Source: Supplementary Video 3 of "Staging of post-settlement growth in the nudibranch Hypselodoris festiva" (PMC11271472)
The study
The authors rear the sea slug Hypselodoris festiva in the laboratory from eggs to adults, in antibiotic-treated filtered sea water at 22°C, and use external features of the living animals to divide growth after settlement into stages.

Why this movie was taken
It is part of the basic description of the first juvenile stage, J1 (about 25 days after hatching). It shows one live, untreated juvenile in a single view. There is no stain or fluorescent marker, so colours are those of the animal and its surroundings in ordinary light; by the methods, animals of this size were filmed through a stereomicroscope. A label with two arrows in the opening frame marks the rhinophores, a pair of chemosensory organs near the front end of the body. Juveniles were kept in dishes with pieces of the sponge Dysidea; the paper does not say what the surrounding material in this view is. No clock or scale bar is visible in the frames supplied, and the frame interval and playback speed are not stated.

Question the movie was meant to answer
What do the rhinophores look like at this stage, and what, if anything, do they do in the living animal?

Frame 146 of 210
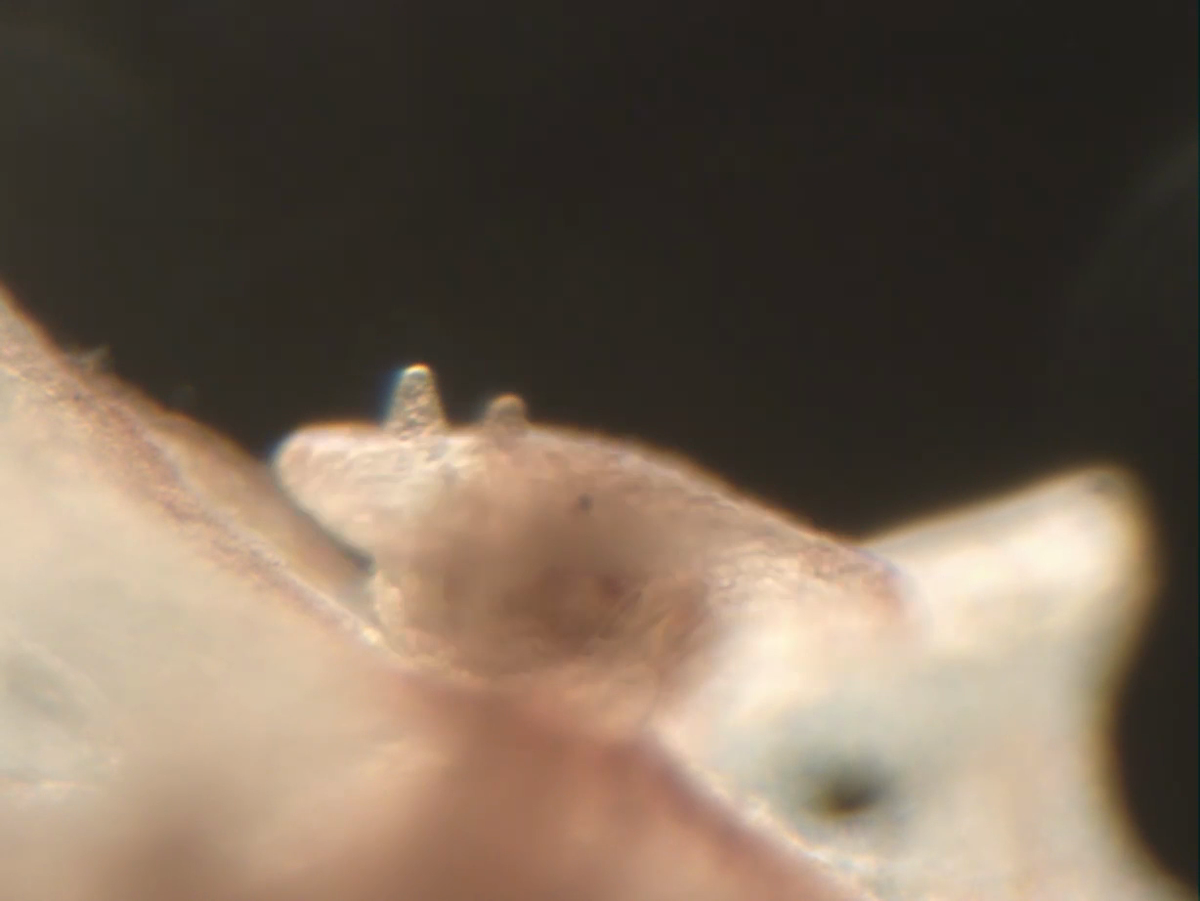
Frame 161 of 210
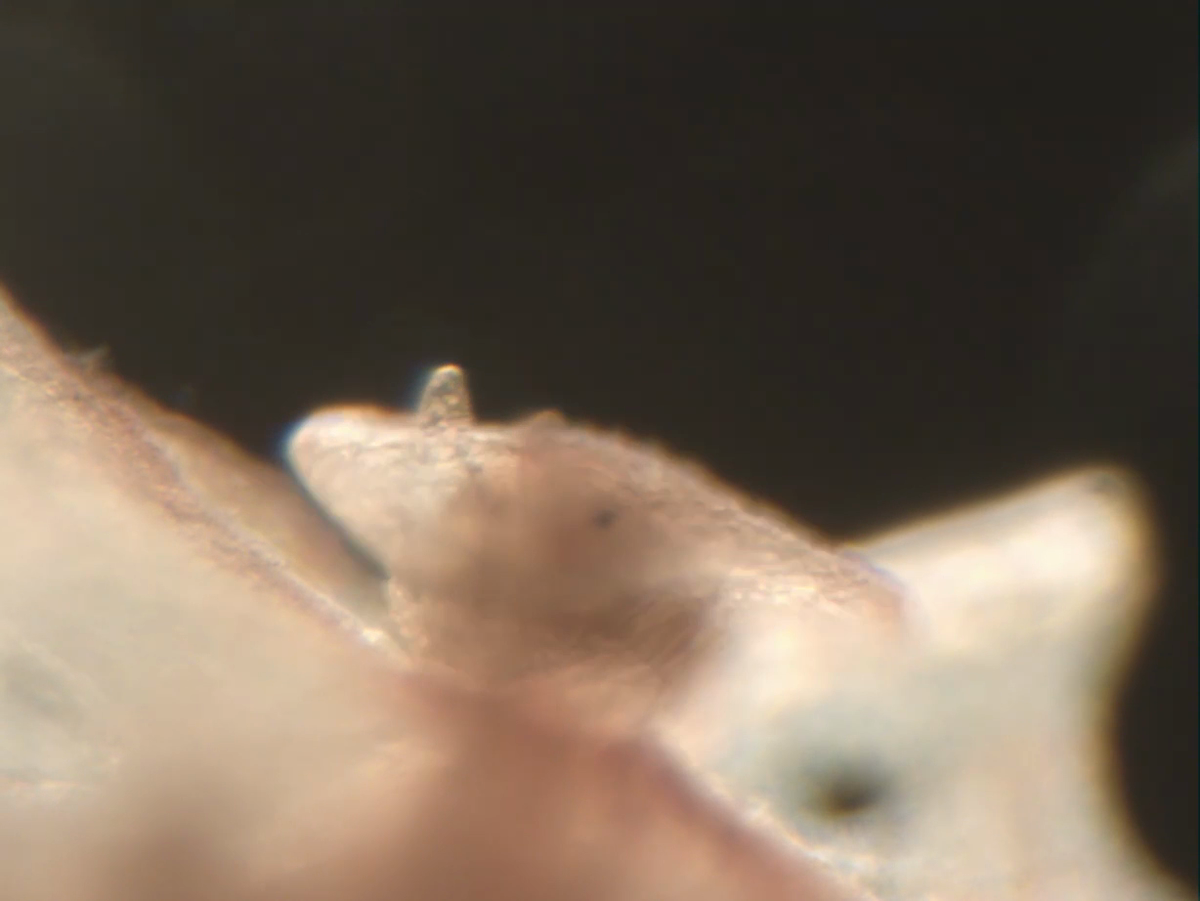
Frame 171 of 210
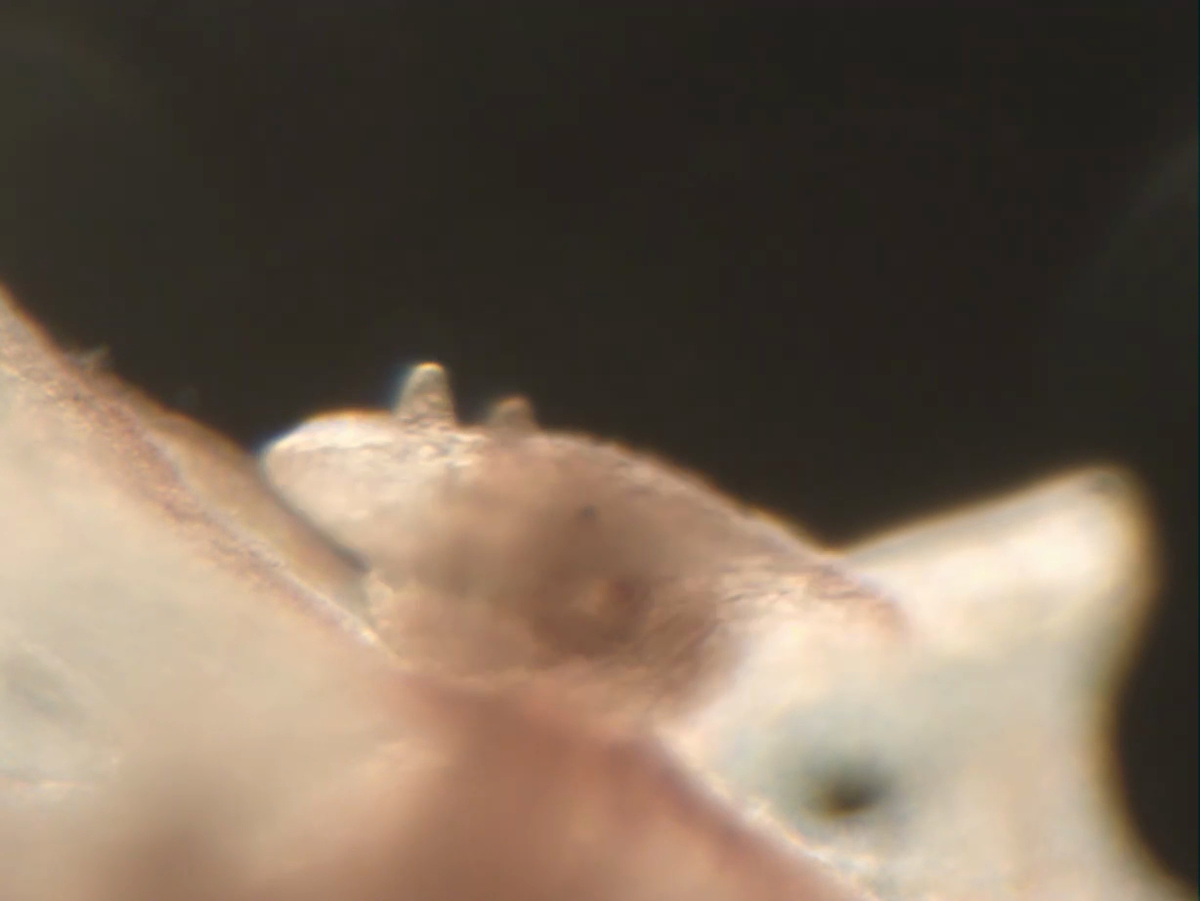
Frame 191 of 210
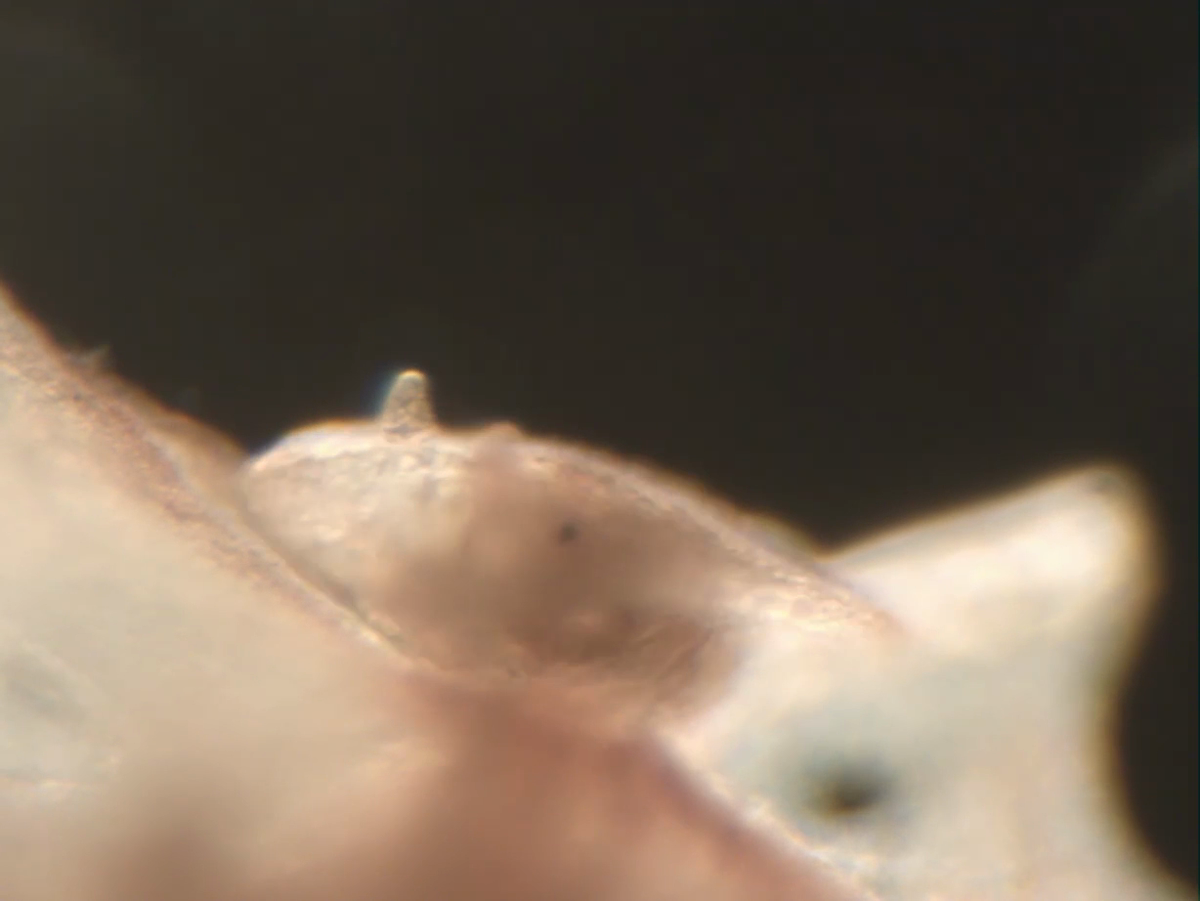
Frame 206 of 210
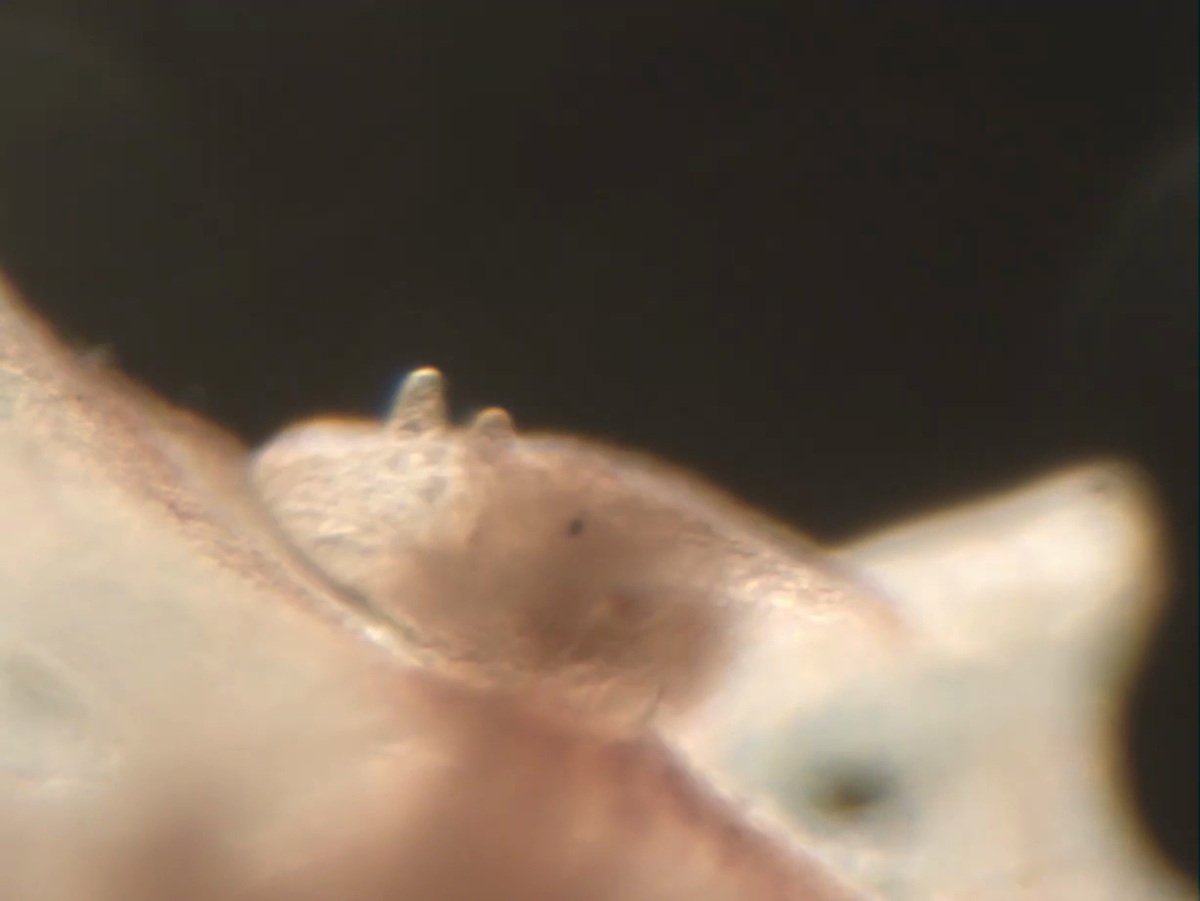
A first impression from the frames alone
One rhinophore sinks and returns repeatedly while its partner stays out. The frames show the rear tentacle falling from a dome to a slight bump (146-161), standing again as a short peg (171-176), fading and vanishing (182-188), then returning as a knob (191-206). The front tentacle keeps nearly full length throughout. The mantle outline beside the rear one does not rise to cover it at 188 or drop to uncover it at 206, so covering alone is a poor explanation. Inference: each retractor can be driven separately at J1, so one sensor can stay exposed while the other is sheltered. This contrasts with the paired withdrawal at 77-90 and goes beyond the authors' label, which describes both being retracted. Head yaw and tilt change at the same time, so this is not settled.

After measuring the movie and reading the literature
Young sea slug may withdraw one feeler alone
In one film of one tiny juvenile sea slug, one of its two scent-sensing horns probably pulled in once by itself and gradually came back while its partner stayed up; an earlier dip of the same horn is mostly explained by the head tilting.

What cannot be settled comes first: no dorsal view, second animal or frame rate exists, so length cannot be fully separated from head roll. What remains is one probable event in one animal.

Rhinophores are paired scent organs that dorid slugs withdraw into pockets. The first reader saw the rear one sink and return repeatedly while its partner stayed out, and inferred separate control of each side at J1.

The heights are real, but each image is repeated five times, so frames 146-206 hold 13 images. Above the mantle outline the front stays 44-56 px, while the rear goes 28, 22, 10, 11, 17, 30, 28, 18, 3, 9, 10, 18, 18. The same tracing recovers the authors' labelled paired retraction: front 55 to 2, rear 24 to 2.

The two dips differ. Over 16 images after that retraction, the rear tip moves with the eye spot seen through the mantle (r = 0.91, residual SD 3.8 px); the front tip does not (r = 0.17). In the first dip, eye and rear tip descend together by 16 and 18 px. That is mostly tilt. Change of view can do this without retraction: between 26 and 76 rear height fell from 42 to 24 px.

The second dip is harder to explain so. In 181 the rear dome is dim and half-transparent, red intensity 150, 87, 53 across 176, 181, 186, while the front is unchanged (168, 167, 164). In 186 it is gone, at least 9 px beyond the tilt prediction; the labelled retraction gives 15-16. The neighbouring outline falls rather than rises, so covering by the mantle edge is excluded. Blending of frames fits poorly, since fractions differ between regions. With outline matched, the rear is 3 px in 186 and 18 px in 201; eye movement accounts for about 5 of those 15 px.

Against it: 9 px is about 2.4 SD, frame 156 reaches 6.9 without being counted as retraction, the eye drops 17-19 px from 176 to 186, and 181's tip height lies on the tilt line. I put one-sided withdrawal at about 65%. That it was muscular, separately driven or useful is inference.

The source says J1 animals retract rhinophores 'freely' and calls them 'paired retractable'. Figures 2, 3, 4 and S4 are stills and do not show one-sided retraction. Searches found no direct precedent in juveniles, yet separate withdrawal of paired head organs would be unsurprising in gastropods (recalled knowledge). Verdict: a modest, probable extension of the authors' statement; 'repeatedly' is not supported.

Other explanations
1. Head tilt or roll hides the rear tip, no retraction. For: r = 0.91 with eye height; explains 151-166; the 26-76 decline; the eye drop at 176-186. Against at 186: ghost in 181 with bright front; excess over the fit; about 10 of the 15 px difference between 186 and 201 remains after allowing for the eye. About 27% for 186; about 75% for 151-166.
2. Mantle edge rises over a fixed rhinophore. Against: outline at x=560 goes down, 431, 432, 436 in 176, 181, 186. About 2%.
3. Whole-frame blending, compression or defocus makes the ghost and the loss. Against: fitted fractions of 176 in 181 differ between regions (0.33-0.77), the front does not dim, and the rear profile does not clearly widen. Local compression residue is not excluded for the ghost, but does not explain absence in 186. About 5%.
4. Passive sinking from body pressure or tissue pulled inward, rather than a driven retractor. Not separable here; included in the 65% because it would still be one-sided withdrawal.
5. Duplicated frames: true, affects counting only.

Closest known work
Nearest opened: PMC11271472, the source. Same animal and movie; reports free retraction into the cavity and labels both as retracted. Left as new: one probable unlabelled event in which only one side withdrew.
PMC1526719 (opened, passages): Aplysia rhinophore has longitudinal and horizontal muscle bundles and contracts during dissection; sidedness not treated in passages read.
PMC2822759 (opened, passages): rhinophore rudiments and muscle development in an aeolid; retraction not treated in passages read.
PMC4193815 (abstract and one passage): Helix tentacle-positioning muscles and their innervation; one-sided withdrawal not found in what I read.
PMC4105495, PMC5830682 (not opened, abstracts only): Pleurobranchaea approach and avoidance turns; whole-body responses.
Nine searches found no paper on one-sided rhinophore retraction in a juvenile dorid. That adult dorids pull in a touched rhinophore separately is recalled natural history, not tested here.

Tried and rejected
Two clean sink-and-return cycles: dropped after the tilt fit. Eye contrast (r = -0.30) and rhinophore spacing (r = 0.31) as posture markers: weak over 121-206. Patch registration between images: patches disagreed and some returned zero, not used. Frame 1 heights: spoiled by label arrows, ignored. Whole-frame blending as source of the ghost: rejected. Replication in other movies: no suitable view. A two-marker head-pose model was not fitted; one visible eye cannot separate roll from pitch.

